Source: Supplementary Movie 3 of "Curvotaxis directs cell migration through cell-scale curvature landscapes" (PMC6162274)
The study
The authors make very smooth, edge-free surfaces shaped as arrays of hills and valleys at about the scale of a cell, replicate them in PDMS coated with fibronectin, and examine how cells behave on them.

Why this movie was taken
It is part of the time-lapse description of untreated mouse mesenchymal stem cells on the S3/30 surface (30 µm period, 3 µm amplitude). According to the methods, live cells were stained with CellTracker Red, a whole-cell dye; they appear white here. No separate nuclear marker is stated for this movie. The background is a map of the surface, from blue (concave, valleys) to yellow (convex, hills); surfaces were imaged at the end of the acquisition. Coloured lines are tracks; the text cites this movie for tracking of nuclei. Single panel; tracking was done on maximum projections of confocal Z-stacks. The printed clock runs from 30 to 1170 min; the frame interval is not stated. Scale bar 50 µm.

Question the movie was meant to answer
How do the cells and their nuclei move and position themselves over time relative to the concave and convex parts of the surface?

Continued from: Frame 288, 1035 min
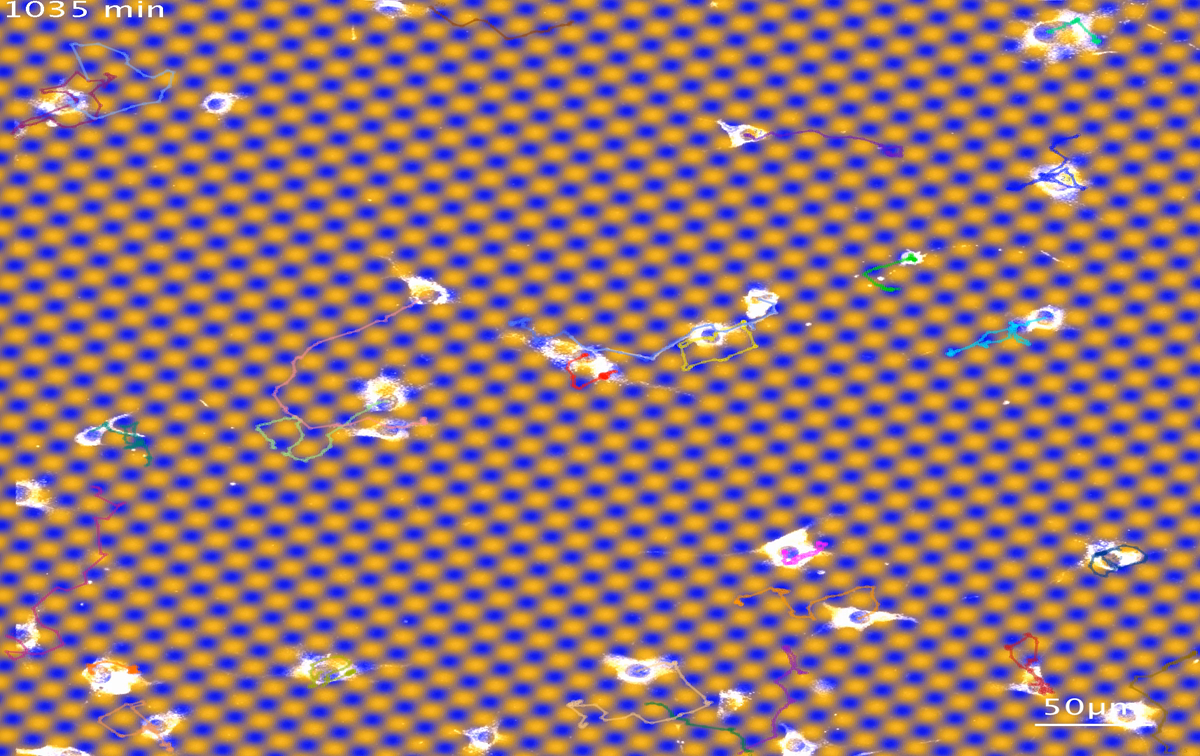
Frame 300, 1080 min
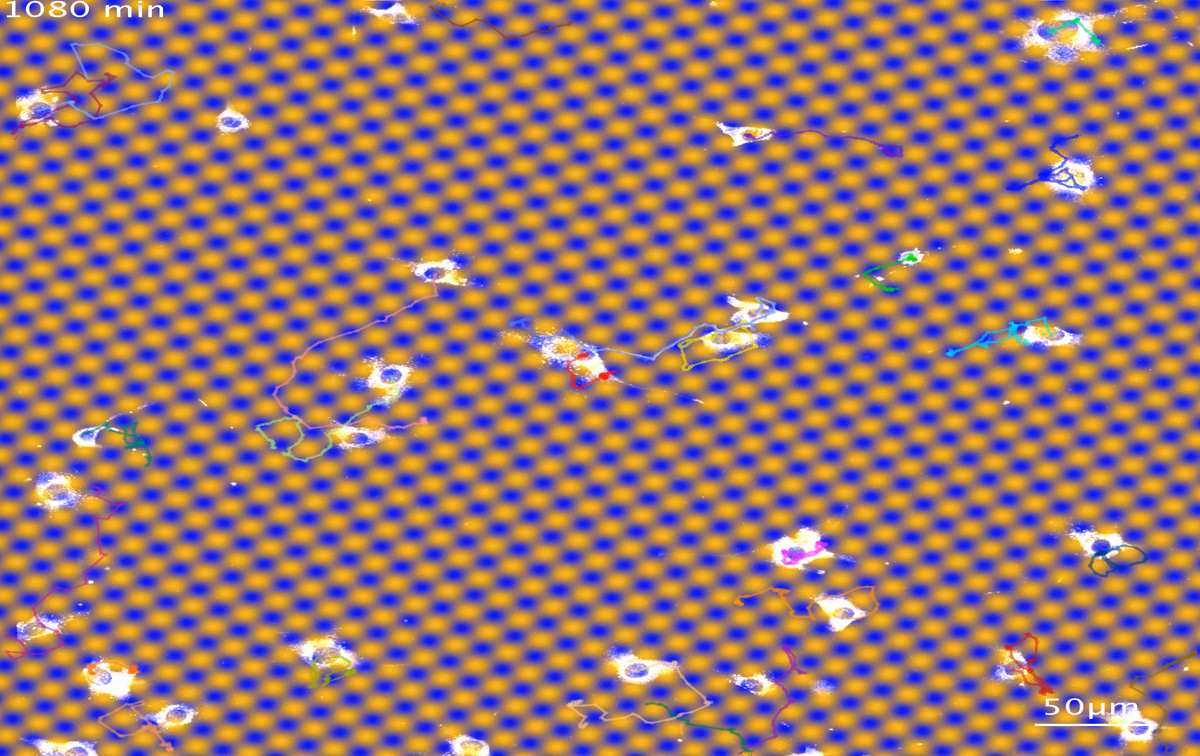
Fronts are again reaching the next valley before the nucleus follows. The small, compact cell beside the upper-left daughter shows this best: by 1050 min it spreads a thin lamella toward the neighbouring concave spot, its body follows by 1065 min, and by 1080 min it is compact again with concave map beneath its nucleus, about 25 µm on. New adhesions in that valley probably gave actomyosin something to pull the nucleus toward.

All three nuclei left of centre now lie over concave map. The upper one, on a hill at 1035 min, gets there by about 1065–1080 min, so that exit was a crossing. The lower cell reverses by roughly 20 µm with its nucleus over concave map by 1065 min. The large bright cell's small neighbour withdraws its long process around a nucleus that remains in or near a valley.

Against the bias, the yellow-tracked cell advances from concave onto mixed or convex map, the cyan-tracked cell stretches with convex or mixed map beneath its nucleus, and a cell near the left edge also sits partly over convex map.

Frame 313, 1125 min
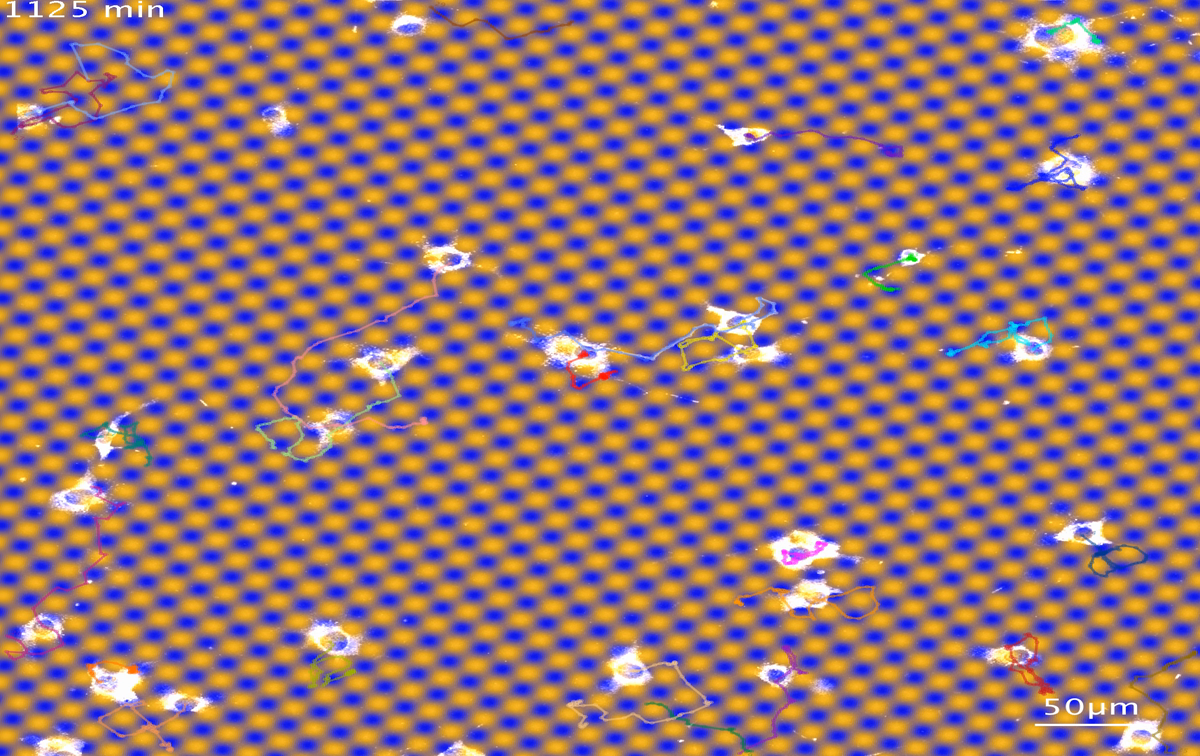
Cells are drawing themselves together around nuclei that step into valleys, sometimes by way of a hill. The small, compact cell beside the upper-left daughter gives a clear sequence: its nucleus leaves concave map, lies over convex map at 1110 min and reaches concave ground again by 1125 min, roughly 30 µm from its start. Such a quick crossing suggests that front traction carries it over before the valley slows it, though steady crawling could also place it there.

The cyan-tracked cell gathers its stretched body by 1110 min, bringing its nucleus from mixed ground onto concave map, where it remains at 1125 min. The cell near the left edge also brings its nucleus squarely over a valley at 1095–1110 min, but it is already edging onto mixed ground by 1125 min. Released rear adhesions probably let actomyosin pull both bodies in.

Against the bias, the large bright cell's small neighbour reverses by nearly 30 µm, leaving its nucleus on mixed or convex map, while the large cell's own nucleus barely moves. The lower cell left of centre likewise travels back onto mixed ground.

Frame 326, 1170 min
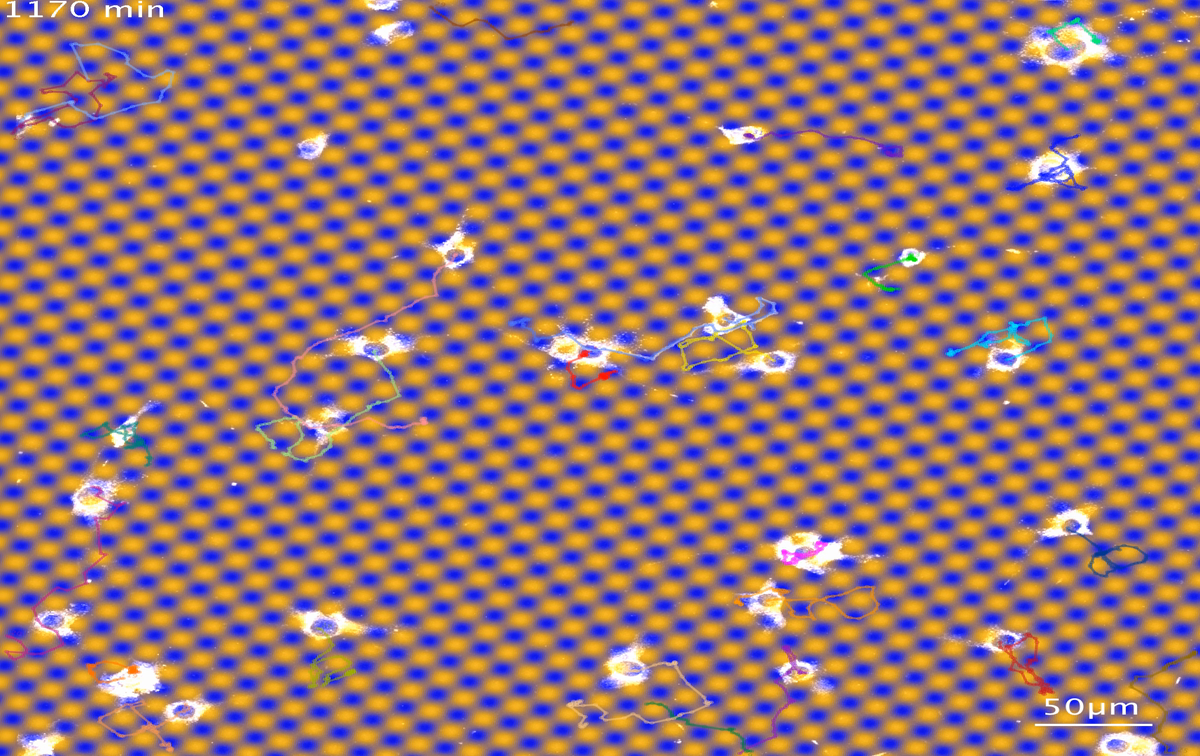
Nuclei are still hopping between valleys at the end of the recording. The cyan-tracked cell's nucleus leaves its concave spot, crosses mixed ground around 1155 min and lies over the next valley at 1170 min, about 30 µm away. The yellow-tracked cell carries its nucleus roughly 20 µm off a hill onto concave map, and the large spread cell at the upper right moves its nucleus out of one valley at 1155 min and over another by 1170 min. Front traction probably starts these moves, with lower nuclear compression favouring a pause in the valley. Left of centre, the upper cell extends a long process while its nucleus stays over concave ground, again separating probing from nuclear advance.

Against the bias, the large bright cell's small neighbour crawls another 35 µm and shows convex or mixed map beneath its nucleus, while the large cell's own nucleus hardly moves.

Across the movie, valleys act as preferred but escapable stopping places rather than traps: about three quarters of nuclear positions lie over the concave half of the surface, against half expected by area. The actomyosin mechanism remains inferred, and flat controls are missing.

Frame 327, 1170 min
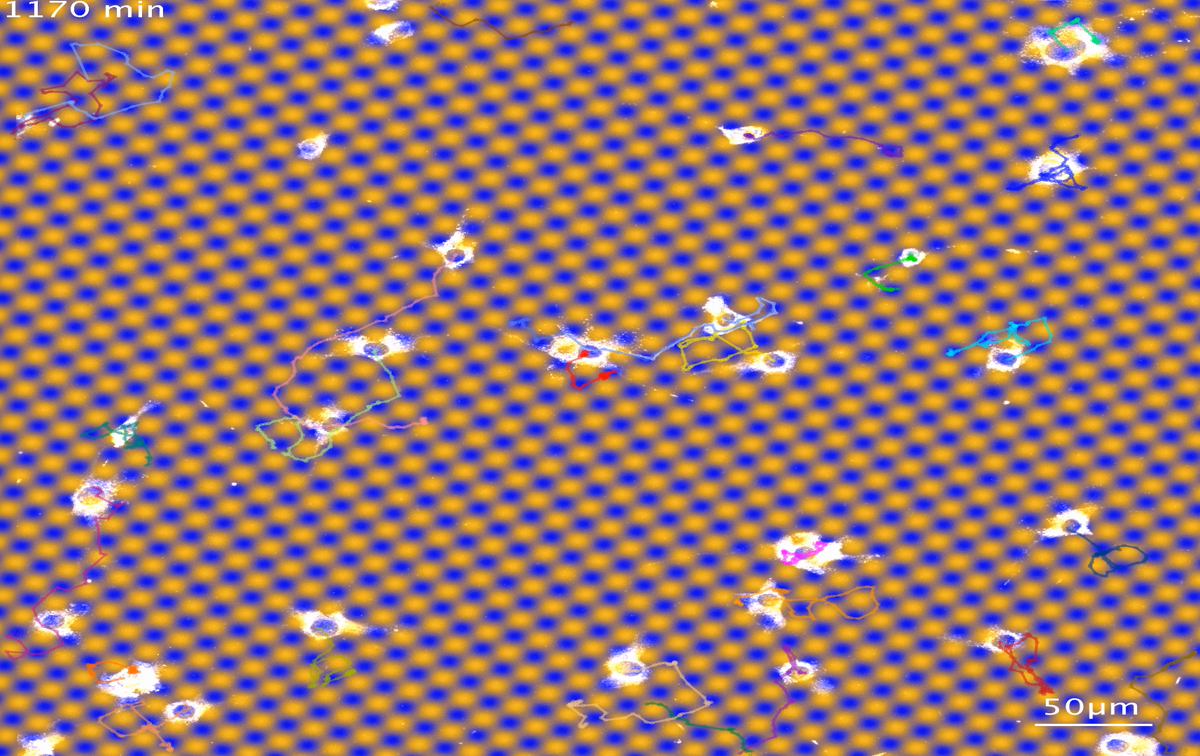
The cells and nuclei do not visibly change here: the clock still reads 1170 min and the final state is held, so this pause is not evidence that nuclei have settled.

The accumulated tracks summarise how differently the cells behaved. The large bright cell's nucleus used only two neighbouring valleys, hopping about 30 µm to the second early on and returning hours later, despite repeated reshaping of the cell's edge, whereas the upper cell left of centre followed a long, curved path across many hills and valleys. The cyan- and yellow-tracked nuclei instead wandered locally and revisited ground. Cells on the same relief therefore differ in motility, probably because they differ in how stably they polarise and how quickly their adhesions turn over.

Many nuclei end over concave ground, but some remain on convex or mixed map. That supports a curvature bias that traction can override; neither the final positions nor the tracks alone reveal the forces on the nucleus.

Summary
Mesenchymal stem cells crawl by extending fronts, gripping fronts with adhesions and releasing their rears; the nucleus usually follows later. At 30 min the cells were partly spread, many with nuclei already over or near valleys. Over the first two hours, edges generally reshaped more than nuclei moved. Nuclei then moved in steps of about one 30 µm relief period: off a valley, briefly over convex or mixed ground, then into another valley, as the cyan-tracked nucleus did at 465–495 and 1140–1170 min. Other steps ended on hills or reversed. The large bright cell's nucleus used only two neighbouring valleys, moving to the second by 225 min and back by about 630 min, whereas the upper cell left of centre took a long, curved path. Two cells divided: one at the upper left rounded by 480 min and split by 510–525 min, and one near the bottom rounded by 540 min and split by 555–570 min. Front traction, rear release and lower nuclear compression in valleys probably explain the pauses; models and experiments elsewhere support less nuclear compression on concave surfaces [PMC12502368, PMC5511597], but neither forces, adhesions nor actomyosin were imaged here.

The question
Largely answered for position, partly for cause. Cells moved across both curvatures, often spanning both, while nuclei paused mostly over concave ground and crossed higher ground between stops. About three quarters of nuclear positions lay over the concave half of the surface, against half expected by area; the share fell from about nine tenths in the first 90 min to about two thirds in the last four to five hours. The fall may be real, or may reflect thin cytoplasm over hills being mistaken for nuclei as cells spread. The clearest sequences are the large bright cell at 180–225 min, the cyan-tracked nucleus at 465–495 min, the upper cell left of centre at 870–915 min, and the compact cell near the upper-left daughter at 1080–1125 min. Counterexamples include the large bright cell's small neighbour at 960–975 and 1125–1170 min. Valleys therefore look like escapable resting places. Early occupancy may reflect landing, nuclei are inferred from dim ovals, positions within one cell are not independent, and no flat control is shown. The printed scale bar disagrees with the stated 30 µm period, so distances are scaled to the relief.

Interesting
First, paths may follow the lattice. The yellow track closes into a near-rectangle whose long sides seem to run along rows of the relief by 975 min. Nearest valleys are separated by saddles rather than summits, so cells might prefer saddle routes between hills. Confidence is low, from few tracks; compare step angles with lattice axes, rotated lattices and simulated random walks.

Second, edge activity and nuclear travel differ between cells. The large bright cell remodels repeatedly yet shuttles its nucleus between only two valleys, while others migrate far. The difference is clear; its cause is not. Polarity stability, adhesion turnover or nucleus–cytoskeleton coupling could differ. Image actin, paxillin and nuclei together, then perturb LINC complexes or myosin.

Third, after the upper-left division, one daughter had concave map beneath its nucleus at 525–540 min, lost it by 570 min and regained it at 585 min, while its sister held concave map only from about 645 min. Lasting nuclear positioning may need respreading and renewed polarity rather than following directly from division. Confidence is low, because only this division of the two was followed closely; follow many divisions with a nuclear label and measure time to first stable valley occupancy.

